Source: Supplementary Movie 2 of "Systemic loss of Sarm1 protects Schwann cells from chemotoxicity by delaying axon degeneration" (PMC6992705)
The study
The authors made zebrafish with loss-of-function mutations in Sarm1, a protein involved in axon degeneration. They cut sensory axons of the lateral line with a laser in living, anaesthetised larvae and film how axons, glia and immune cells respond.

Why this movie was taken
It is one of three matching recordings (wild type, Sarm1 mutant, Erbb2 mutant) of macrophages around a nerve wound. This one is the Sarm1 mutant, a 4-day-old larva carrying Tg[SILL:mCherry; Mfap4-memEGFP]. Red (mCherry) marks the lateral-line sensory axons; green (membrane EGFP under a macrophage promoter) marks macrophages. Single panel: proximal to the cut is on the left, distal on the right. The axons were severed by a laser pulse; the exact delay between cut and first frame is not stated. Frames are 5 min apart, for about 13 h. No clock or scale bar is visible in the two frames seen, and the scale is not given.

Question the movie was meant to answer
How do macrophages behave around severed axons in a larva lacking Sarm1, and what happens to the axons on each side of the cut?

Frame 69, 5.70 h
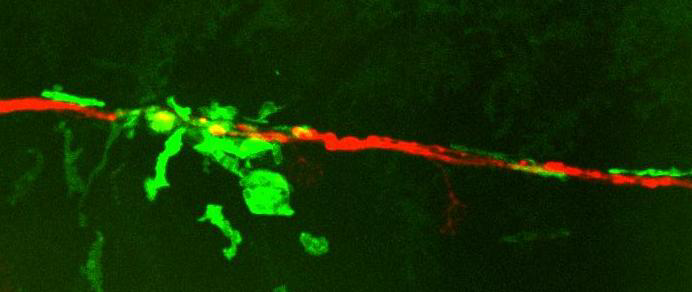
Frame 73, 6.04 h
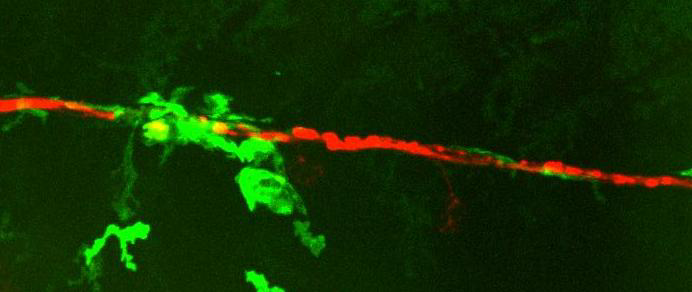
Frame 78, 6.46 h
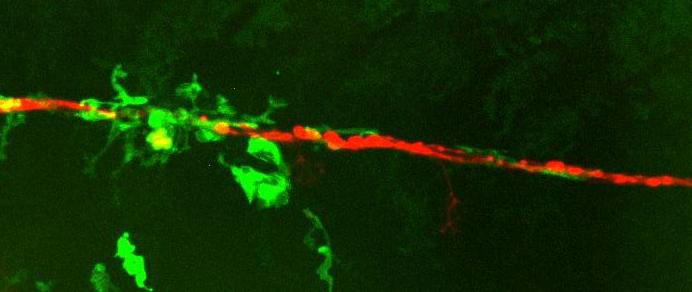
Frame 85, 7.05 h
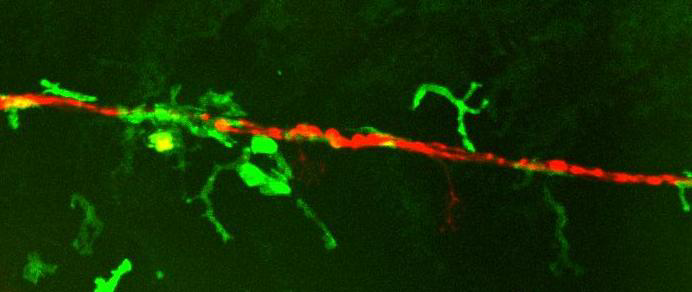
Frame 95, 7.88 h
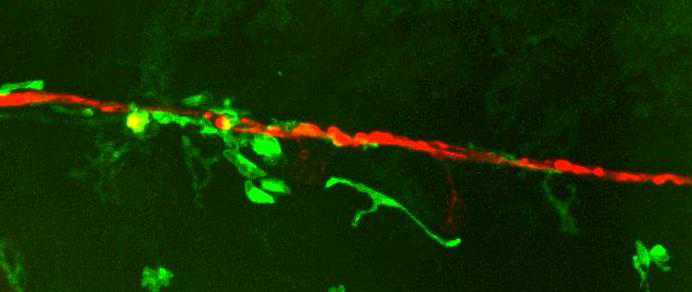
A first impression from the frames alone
Regrowing axons appear to re-enter neuromast arbors in near-to-far order while the old severed axons still stand. Seen: the mCherry strand across the gap appears first, then the nearer arbor brightens, then a bright front enters the farther stalk and fills that arbor (about 11.2-12.5 h). The farther arbor was dimmest just before this, so a global gain in signal does not explain it. Established: severed Sarm1-deficient axons can persist. Inference: new axons grow along a nerve still occupied by old axons and reach terminals whose old branches may not have been removed, so two generations could share one neuromast. Refilling of old axons by fusion would give a similar order.

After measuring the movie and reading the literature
Regrown axons refill nearer, then farther sensory organ
In one fish whose cut axons do not fall apart, signal crosses the wound and then enters the nearer and later the farther of two sensory organs while the old cut axons still stand, which fits regrowth already shown by the same laboratory with old and new axons marked in different colours.

This movie cannot tell new axons from old ones: both are red, the old bundle is saturated, and no uncut Sarm1-mutant neuromast is in view. What follows rests on one larva and two arbors.

After a nerve is cut, the far piece normally crumbles and new axons grow into the emptied path. Without Sarm1 the far piece stands for days. Here, after drift correction, a faint strand appears in the gap at about 5.5-6.5 h and is continuous by about 7-7.5 h. The near arbor, dimming until then, gains a bright tip in its stalk at about 8.1 h. The tip stalls and its lower loop fills only at about 11.4 h. The far arbor dims until a front enters its stalk at about 11.4 h and fills it at about 12.3 h. The same detector fired in 0 of 56 rows at each of six arbor-free places, and background, bundle intensity and sharpness show no lasting step.

Near-first is therefore true for stalk entry and for filling, in 2 of 2 arbors. It is not strictly sequential: the near loop and far stalk brighten together, which counts against a single front that finishes one organ before starting the next, and leaves room for a late shared rise in label.

Regrowth past the old axons is the best reading, because entry into one short arbor takes hours with stalls and the final arbors differ in shape. That is inference. The separating experiment was published by the same laboratory: 0 of 7 Sarm1-mutant axons fused, and new axons grew past old segments to re-innervate neuromasts (PMC7382949). The source paper says clearance is unnecessary for re-innervation, and Fig. 8d shows new axons beside old. Supplementary Fig. 4 shows growth across the gap but matches Movie 6, not this larva.

What is left as new is the timing over two organs in one animal. Distance alone predicts the order, and the front cannot be followed between the stalks. None of the five other movies can repeat it.

One lead remains: both old arbors lost about half their signal before new signal came, while a measurable bundle stretch did not end dimmer. Terminals may withdraw before shafts, but bleaching, focus and movement of cytoplasm are untested. Old and new branches sharing a neuromast is also untested. Two-colour imaging over days, with an uncut mutant neuromast, would settle both.

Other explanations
1. Fusion and refilling of old axons, about 6%. For: gives near-to-far order, and explains near loop and far stalk brightening together. Against: about 3 h of stalls within one short arbor; changed arbor shape; 0 of 7 fused in this mutant. Not excluded by this movie.
2. Focus, gain or movement artefact, about 2%. For: simultaneous change at about 11.4 h in two places. Against: 0 of 56 rows at 6 control places, no lasting sharpness step, steady background and bundle, a front travelling down the far stalk. The uncut wild-type arbor in movie 1 mostly stays at 23-28 with one value of 33; it is not a Sarm1 control.
3. Late thickening or more label arriving in axons already there, or spared axons, about 4%. For: the simultaneous 11.4 h rise. Against: a gap with no convincing strand early on, though macrophages hide part of it.
4. A special near-to-far rule: unsupported; distance alone predicts the order, with two arbors in one animal.

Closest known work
Nearest: PMC7382949 (opened in full), same laboratory, mutant gene and nerve, with old and new axons separately coloured: 0 of 7 fused; new axons pass the old ones to re-innervate neuromasts. Left as new here: only the time course over two successive organs in one larva.
PMC6992705, the source (opened): states re-innervation without clearance.
PMC7930918 (opened): Sarm1 loss speeds regrowth; no timing by organ.
PMC12330684 (passages): wild type; pioneers pass a neuromast and a follower enters about 6 h later, after old axons degenerate.
PMC4214607 (passages): wild-type re-innervation is variable; old axons gone.

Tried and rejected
One kymograph speed linking bridge, near and far arbors: failed, bundle saturated and its swellings drift. Box means in the gap: confounded by the engulfed red ball, so ridge medians away from it were used; these are still affected by debris. Strict order 'near arbor filled, then far stalk entered': rejected, since near loop and far stalk rise together at about 11.4 h. Movie 1 as wild-type control: its gap does not close and its right strand becomes continuous from the right and advances leftward, so it is no simple comparison. Supplementary Fig. 4 as evidence for this larva: rejected, its panels match Movie 6.

